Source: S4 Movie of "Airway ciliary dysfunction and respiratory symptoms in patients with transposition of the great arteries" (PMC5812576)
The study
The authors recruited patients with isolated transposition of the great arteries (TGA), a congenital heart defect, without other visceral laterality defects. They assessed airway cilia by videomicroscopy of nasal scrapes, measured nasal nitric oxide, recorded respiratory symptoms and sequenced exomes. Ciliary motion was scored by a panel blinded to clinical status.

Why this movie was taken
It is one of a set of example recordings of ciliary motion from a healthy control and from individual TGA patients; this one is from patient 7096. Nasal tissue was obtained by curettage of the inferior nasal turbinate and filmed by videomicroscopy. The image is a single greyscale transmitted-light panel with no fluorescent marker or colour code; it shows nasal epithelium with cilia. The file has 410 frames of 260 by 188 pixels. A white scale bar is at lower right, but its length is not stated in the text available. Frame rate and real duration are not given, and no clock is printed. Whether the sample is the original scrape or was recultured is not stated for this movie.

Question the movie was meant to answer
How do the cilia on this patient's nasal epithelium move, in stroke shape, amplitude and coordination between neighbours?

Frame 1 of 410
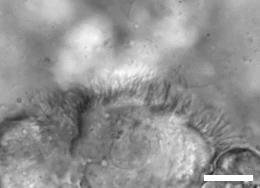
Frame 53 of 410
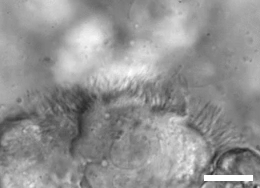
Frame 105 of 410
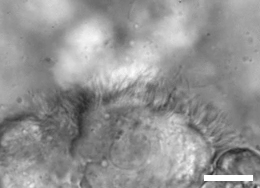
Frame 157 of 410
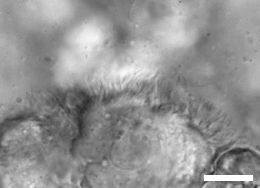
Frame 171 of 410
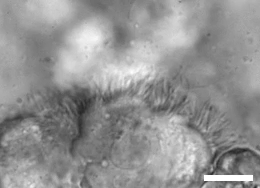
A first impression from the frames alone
Different beat rates may coexist on one multiciliated cell. Per the notes, the inner tuft repeats about every 42 frames, its outer edge about every 29 and the shoulder about every 50. The frames show no clear lateral membrane between the inner and outer tuft, or between the tuft edge and the shoulder. Cilia on one cell normally share cytosolic calcium, cAMP and ATP, so they are expected to beat at similar rates. If two of these patches sit on the same cell, the rate difference would have to arise below the cell level, for example in axoneme composition, local load or basal-body anchoring. The simpler alternative is that unresolved junctions or overlapping cells in depth separate the patches.

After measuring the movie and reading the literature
Neighbouring ciliated patches beat at different rates
In this scrape of nasal lining, two neighbouring patches of cilia keep clearly different beat rates and a third shows two rates mixed, but no cell borders can be seen, so nothing shows that two rates share one cell.

The test that would decide this, whether a change of beat rate falls on a cell border, cannot be run here. The nearest substitute, brightness breaks along the surface, came out negative (p=0.99). The movie therefore cannot say which patch belongs to which cell.

What is seen is that the cilia do not share one rate. Two of the three named patches hold up in independent halves: the outer tuft edge at 29.9 and 29.5 frames, the shoulder at 47.1 and 52.6. A separate recurrence test agrees, 29-31 and 49-50. Across the rim only 10 of 18 sectors keep their main period, yet the halves match better than shuffled sectors do (p=0.0005). Drift is small, and removing a compression pulse every 24 frames changes nothing. Tile rates spread by 0.47-0.74 of the median here against 0.05 in the healthy control.

The third patch, the inner tuft, needs correcting. It is not a 42-frame beat. It carries two rhythms, about 22 and 36 frames; the slower leads in the first half and the faster in the second, though both are present in both. Two unrelated rhythms share 7 of 20 inner tiles. That could be layers of cilia in depth, a tuft changing pace, or one cell with two rates.

I favour different cells, some overlapping, at about 80%. The mass is over three nucleus-widths across and the patches lie about one and two nucleus-widths apart (inference). One cell with two rates is about 10%, unsteady beating about 7%. The cause of the rate differences is untested.

The patchwork is not special to this patient. Of three usable comparison movies, one, from a patient scored normal (S6A), has two adjoining rates, with 7 of 8 columns keeping theirs; S3 has a mild gradient and the healthy control no comparable step. Two movies were unusable.

The source paper calls this motion wavy, not asynchronous, and lists one frequency, 6.9 Hz. At 200 frames per second, an assumption, the edge would match it. The motion Methods and Results, Fig 1 and the tables opened contain no map of rates; S1 Methods was unavailable.

Rate patches are known. In zebrafish nose they are stable and labelled single cells match their patch. What is left as new is an example in one human scrape. A membrane dye with a focal stack would settle the inner tuft.

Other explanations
Two rates on one multiciliated cell, about 10%. For: mixed rhythms in 7 of 20 inner tiles with no visible border. Against: depth overlap gives the same picture; cell-scale spacing; zebrafish data.
Irregular beating, with the inner tuft switching between about 38 and 22 frames over time, about 7%. For: leading inner peak changes between halves, 8 of 18 sectors unstable, recurrence only 0.1-0.3. Against: both inner components are present in both halves; the edge and shoulder stay apart. It could explain the inner tuft but not the edge-shoulder difference.
Harmonics, about 2% as sole cause: may explain the 25-frame shoulder peak beside 48-50, but not 29.5 against 48.
Compression or drift, <1%.

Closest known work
Nearest: PMC9940908 (opened, passages), zebrafish nose. Same: patchy beat frequencies, stable over time; single labelled cells match their patch, suggesting cilia of one cell beat similarly. Differs: living zebrafish epithelium, not a human scrape in profile. Left as new: only an example in a human nasal scrape from a TGA patient.
PMC10394421 (opened, passages): frequency maps and distributions in mammalian airway cultures; passages read do not test within-cell differences.
PMC5812576 (source): same sample, one frequency per patient.

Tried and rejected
Alignment of rate steps with surface brightness breaks: negative, p=0.99, so dropped. A single clean 21.7-frame inner rate, my first reading: rejected because the leading peak differs between halves. A single 42-frame inner rate: not supported. Keyframe pulse as cause: rejected. Pixel-wise peak map: speckled. Arc kymographs: too tangled to follow single cilia. S5 and S7 as comparisons: whole-field signal. Contrast enhancement did not reveal lateral membranes.

